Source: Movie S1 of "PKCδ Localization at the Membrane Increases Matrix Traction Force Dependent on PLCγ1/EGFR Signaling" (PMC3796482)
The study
The authors express PKCδ carrying a K-ras farnesylation motif that targets it to the membrane (PKCδ-CaaX), or a non-targeted control (PKCδ-SaaX), in NR6 mouse fibroblasts. They test what the location of this kinase does to the force cells exert, their movement and their shape.

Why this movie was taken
It lets PKCδ and traction force be viewed together in one living cell. A representative cell expressing GFP-linked PKCδ-CaaX, induced with serum (FBS), sits on a soft collagen-coated polyacrylamide gel containing fluorescent beads; force on the gel is calculated from bead displacement. Single merged panel: white is GFP-PKCδ; the colour overlay is calculated traction force (caption: red; the related figure's scale runs from blue, low or none, to red, high). The drawn outline is not explained. 20x objective; one frame every 10 min, stated as 80 min in total, 8 frames in the file. No printed clock or scale bar; pixel size not stated for this movie.

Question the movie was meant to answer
Where are PKCδ and traction force found in the cell over time, and how do the two distributions compare?

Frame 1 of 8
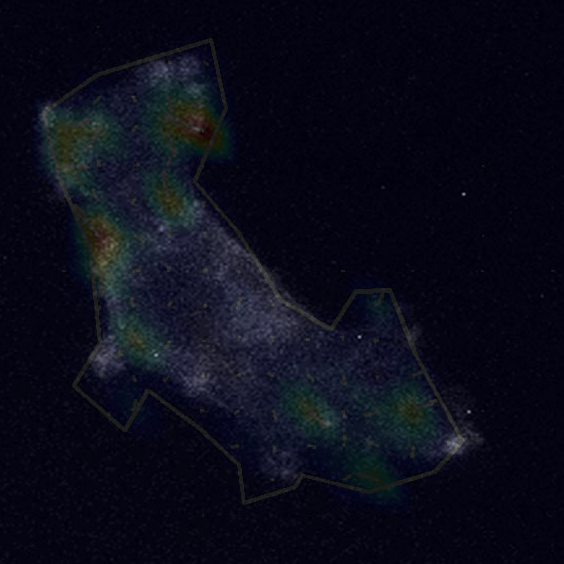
This is a single serum-stimulated fibroblast pulling on a soft gel. Actomyosin contracts inside the cell, and integrin adhesions pass that pull to the collagen, so bead displacement reports where force reaches the substrate. In earlier work on fibroblasts, growth-factor signalling brought PKCδ to the membrane and promoted myosin light chain phosphorylation and contraction. Here the farnesylated CaaX tail does the targeting, which tests whether kinase placed at the membrane sits where the cell pulls.

The cell is already spread, polarised in shape and under tension. Traction is concentrated in separate patches, mostly near the margins: the strongest lie at one end and along the adjoining flank, weaker ones at the opposite end, and the mid-body pulls little. That is the expected pattern if peripheral adhesions anchor opposed contraction, though adhesions are not labelled.

GFP-PKCδ is spread through the body, with brighter accumulations at several edges and corners; a dimmer oval area is probably the nucleus. Several of these accumulations lie beside or just outside traction patches, while the PKCδ-rich mid-body bears little force, so overlap is only partial. Thicker cytoplasm or ruffled membrane could also brighten GFP, and one frame cannot show which end leads.

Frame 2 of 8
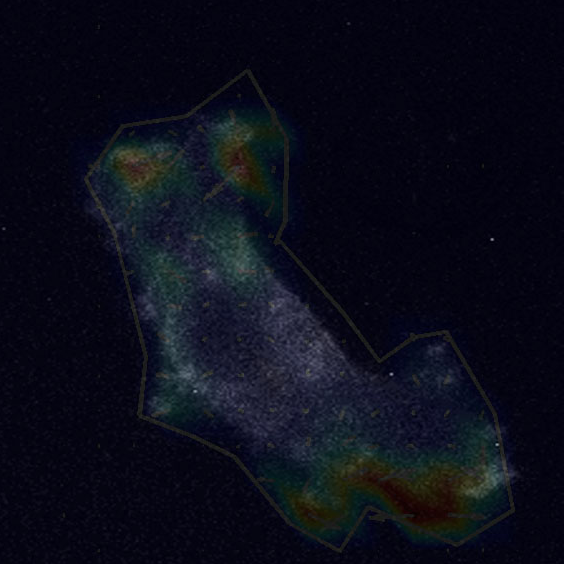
The fibroblast has redistributed its pull within 10 minutes: the end beside the notched margin (the notch end), which pulled weakly, now carries a broad, strong band of traction along its margin, while the flank patches near the opposite end have faded. That opposite end keeps two strong patches, so the cell still seems to be tensed between its two ends. Adhesions at the newly loaded end have probably strengthened as myosin contracts against them, while those on the flank weakened or released. The strongest patch reaches the top of the colour scale in both frames, so the scale may be set frame by frame and only this change in ranking is secure.

The body has barely migrated: it moved by about 2% of the cell's length relative to the bright specks around it. The side protrusion moved with the body, so it has not clearly retracted on its own.

GFP-PKCδ still fills the low-force mid-body. Its bright accumulation at the notch-end corner, already present in the first frame, now borders the new traction band but has dimmed by about a third, and the band's strongest part lies along a PKCδ-poor margin. Prior PKCδ might favour nearby force, but here force rose while local PKCδ fell, and one instance cannot establish either relation.

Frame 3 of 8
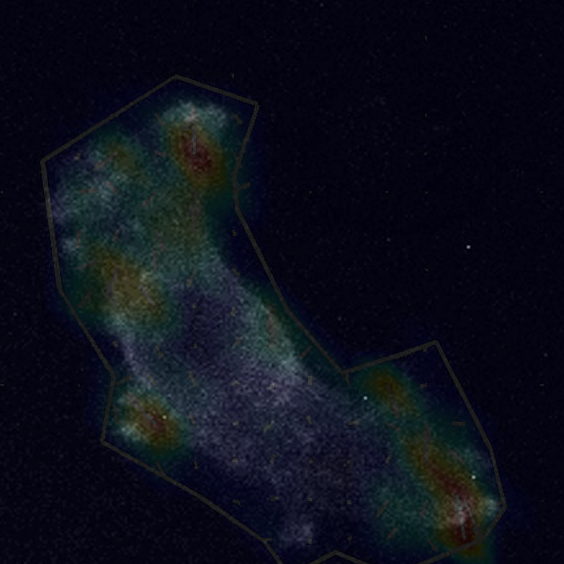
The fibroblast has moved its load again, from a broad pull at one end to discrete sites at both ends and along the flank. The band gained at the notch end in the last interval has gone from most of its margin, leaving strong traction at that end's PKCδ-rich corner and along the adjoining edge. The side protrusion, weakly loaded before, now pulls hard, a patch nearer the opposite end has strengthened, and the concave margin takes up diffuse, moderate force. Such turnover within 10 minutes suggests that adhesions are loading and releasing locally, though part of the cell now lies outside the field and force near that border is less certain.

The opposite end holds its position while PKCδ on its rim nearly doubles in brightness, just outside a traction peak that was already strong.

The notch-end corner and side protrusion carried PKCδ before their force increased, while the PKCδ-poor part of the band lost force. That favours local PKCδ supporting traction, but the PKCδ-filled mid-body and a bright spot at the unloaded margin show that it is not sufficient.

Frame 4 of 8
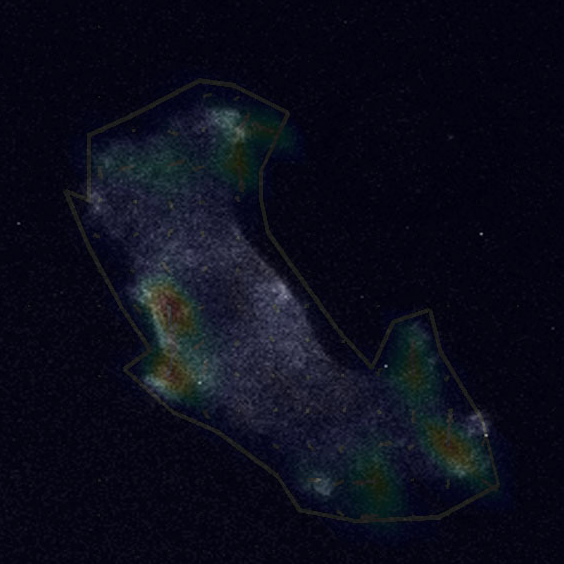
The fibroblast has shifted load from its ends to the flank around the side protrusion, probably as adhesions there take up actomyosin tension while others slacken. The long-lived peak at the opposite end has weakened greatly although its PKCδ-bright rim remains. The diffuse flank patch has given way to a compact, strong one nearer the protrusion, on a stretch of edge that was already PKCδ-bright but lightly loaded. The protrusion still pulls. It lies slightly farther out relative to nearby specks, but the whole body has shifted the same way by about 2% of the cell's length, so neither its outward position nor the inward shift at the notch end is clearly a local change in shape.

PKCδ has gathered into a compact spot on the concave margin, nearly twice as bright as that margin's brightest part 10 minutes ago, just as the moderate force there fades. The margin spot on the notch-end half has stayed put and now adjoins weak traction.

The flank edge and the margin spot fit PKCδ preceding local force, but the opposite rim and concave margin carry PKCδ while bearing less force, so the enzyme's presence does not fix the load. Speck spacing shows that the view is rescaled between frames, so the cell's apparent shrinkage is largely not contraction.

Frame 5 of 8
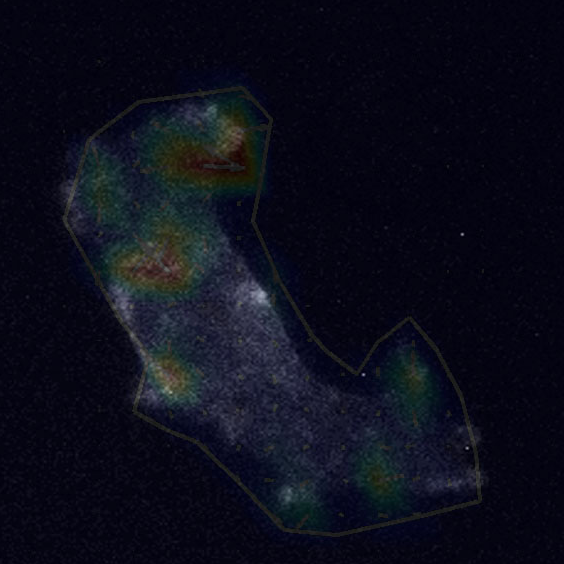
The fibroblast returns most of its pull to the end opposite the notch, whose corner was only moderately loaded 10 minutes ago and now carries the broadest, strongest traction. That end has also widened at this corner, by roughly 5% of the cell's length, and PKCδ has spread into the new edge. Actomyosin has probably tensioned adhesions there as the corner advanced. On the flank, the compact patch beside the bright edge has faded and another, also strong, now lies nearer that end and farther into the cell; this looks more like new loading than one adhesion sliding. The side protrusion still pulls, over a smaller area, and its edge has drawn in relative to both the specks and the cell body, consistent with slipping or partly released adhesion. At the notch end, the corner peak is almost gone, though two moderate patches persist nearby.

PKCδ was already on the rim of the opposite end, but its accumulation at the loaded corner appears in the same interval as the force and overlaps only one side of it. This is better read as PKCδ and force rising together than as PKCδ coming first. The bright flank edge lost force while keeping PKCδ, and the concave-margin spot brightens further while almost unloaded, so PKCδ location seems more stable than traction.

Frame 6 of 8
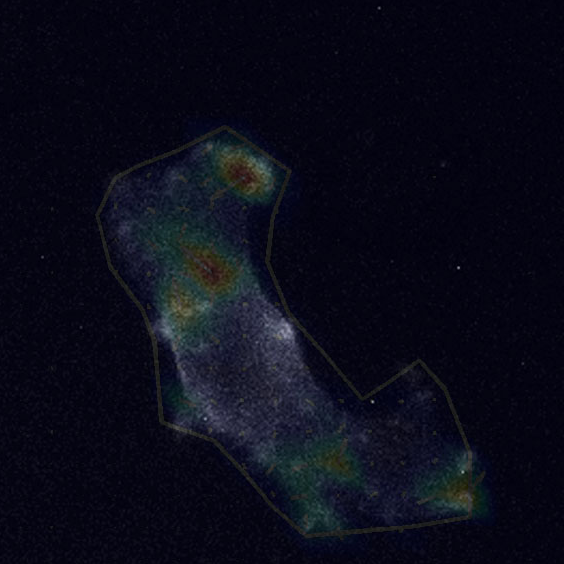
The fibroblast has narrowed its pull at the opposite end's PKCδ-rich corner from a broad region to one compact peak that now largely overlaps the PKCδ accumulation, while force outside it has faded. At the notch-end corner, traction rises at the PKCδ-bright rim that was nearly unloaded 10 minutes ago, and two moderate patches nearby weaken or disappear. Actomyosin has probably tensioned adhesions at these two existing kinase sites, so PKCδ and force match closely at both corners.

The match does not extend to the cell as a whole. The flank load shifts inward as an inner lobe strengthens into a second strong peak and the patch nearer the edge weakens, and a new moderate patch appears within the notch-end half, neither at an obvious PKCδ peak. The side protrusion loses most of its force but keeps most of its PKCδ and its position, so it unloaded without visible retraction. The concave-margin PKCδ spot remains bright and unloaded. Speck spacing shrinks unequally in the two directions, so the cell's narrower shape is not evidence of contraction.

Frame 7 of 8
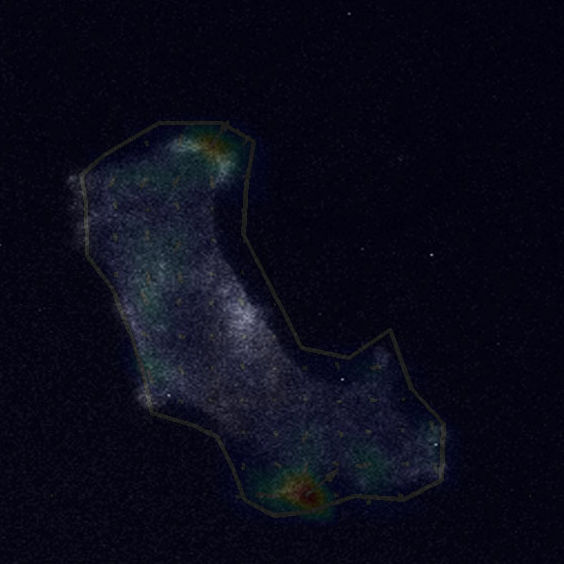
The fibroblast moves its load from its interior back to its two ends. The strong inner patches toward the opposite end have dropped to a faint remnant, while a weakly loaded stretch of the notch-end margin now carries the strongest peak. The other main peak remains at the opposite end's PKCδ-rich corner, narrower and closer to the edge. The cell body has shifted little relative to nearby specks, so actomyosin has probably re-tensioned end adhesions against each other without much migration.

At the opposite corner, bright PKCδ flanks the force peak on both sides, keeping the close association. The new notch-end peak lies beside the small margin spot of PKCδ, which is faint now, so it has no comparably bright PKCδ, and the PKCδ-carrying notch corner has largely unloaded again. PKCδ also persists at the concave margin with almost no force and at the barely loaded side protrusion. This weakens the idea that kinase accumulation predicts where force rises next: over the last three frames only the opposite corner has repeatedly paired the two. PKCδ beyond the outline along one edge makes force there uncertain.

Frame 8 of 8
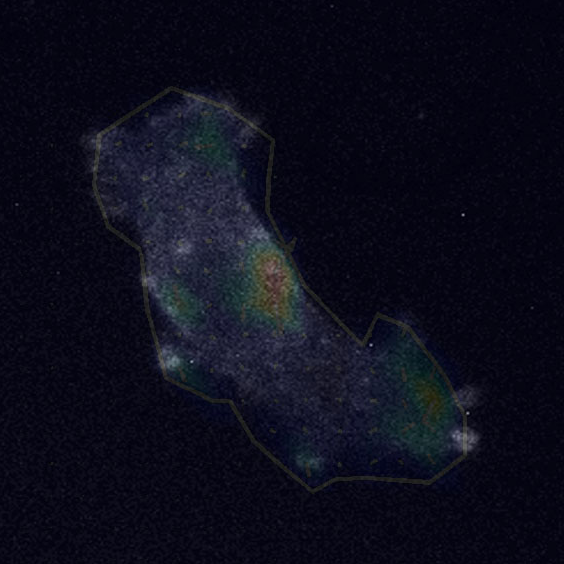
The fibroblast shifts its main load from its two ends to the concave margin, where a compact PKCδ accumulation had sat almost unloaded since frame 4. Allowing for the shift shared by nearby specks, the new peak falls on the same site, so adhesions there have probably taken up actomyosin tension as those at the ends slackened. The PKCδ accumulation itself fades by about a quarter and spreads out as the force arrives, so force rises at a kinase site that is dispersing.

The notch-end margin peak has nearly vanished, leaving weak traction at the small PKCδ spot. At the notch-end corner PKCδ roughly doubles in brightness, while moderate force spreads just inside it rather than on it. The side protrusion also gains PKCδ but pulls only weakly. The opposite corner loses much of its force, while its PKCδ dims only slightly and spreads along the rim.

The concave margin partly revives the idea that PKCδ marks sites able to pull later, but the delay was about 40 minutes and the loss of PKCδ there shows that even a long-lived accumulation is not permanent. Across the movie, the two distributions often adjoin and sometimes coincide, with variable timing; one cell cannot show causation.

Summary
This serum-stimulated fibroblast is probably held by integrin adhesions through which actomyosin pulls on collagen. The sum of these pulls tenses the cell, and any one site can load or slip. At 0 min, traction was strongest at one end and its flank. By 10 min, the end beside the notched margin carried a strong band, and by 20 min both ends and the side protrusion pulled. Load moved to the flank at 30 min, then to the end opposite the notch and its inner flank at 40-50 min, as that end's corner widened. It returned to the two ends at 60 min and peaked at the concave margin at 70 min. The body moved only about 2% of its length back and forth relative to nearby specks, so load was redistributed without clear migration. PKCδ filled the body outside a dimmer, probably nuclear area, and its pattern persisted from frame to frame much better than the traction pattern did. The strongest patch reaches the top of the colour scale in every frame, so rises and falls are safest as changes in rank.

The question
The movie answers this partly. PKCδ occurs throughout the body and in accumulations at corners, the side protrusion and the concave margin. Traction occurs in fewer, shifting patches, mostly near margins but sometimes farther inside. Across the whole cell the two are nearly unrelated: their correlation runs from about -0.2 to +0.2, no better than when the force map is displaced at random. Locally they often adjoin and sometimes coincide: at the notch-end corner in frame 3, at the opposite corner in frame 6, and at the concave margin in frame 8. They separate in frame 2, where the main band lies along a PKCδ-poor margin; in frames 4-7, where the concave margin is PKCδ-bright but almost unloaded; and in frame 7, where a notch-end peak lacks matching bright PKCδ. PKCδ precedes force at the concave margin, rises with it at the opposite corner at 40 min, and dims as force rises at the notch corner at 10 min, so timing is not fixed. One cell, with no SaaX force map here, cannot show that membrane PKCδ causes force.

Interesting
1. A small PKCδ spot on the margin of the notch-end half keeps nearly the same place through most of the movie. It is brightest at 30-40 min, when nearby force is weak to moderate, and faint at 10 and 60 min, when strong traction reaches its margin. It could mark a lasting membrane domain or ruffle that thins when the margin is loaded. Persistence is fairly sure, the link to force and the identity are not. Imaging with a membrane dye, paxillin and GFP-CaaX alone would distinguish these.

2. The concave margin gathers a compact PKCδ spot at 30 min, as moderate force there fades. It pulls strongly only at 70 min, when the spot is dispersing. The kinase may make a site competent while a second step, such as adhesion assembly or myosin activation, sets the timing. This is a guess from one event. Faster imaging with paxillin and a myosin reporter, plus local PKCδ recruitment by light, would test it.

3. The side protrusion ends closer to the body than it began. It was already shorter at its strong pull at 20 min, and it drew in again most clearly between 30 and 40 min while still loaded. Overloaded adhesions may have slipped. The 30-40 min step is fairly sure because it exceeds the movement of the cell body; the specks may be fixed camera pixels rather than gel marks. The cause is speculative. Adhesion imaging with calpain or myosin inhibition could separate slipping from disassembly.

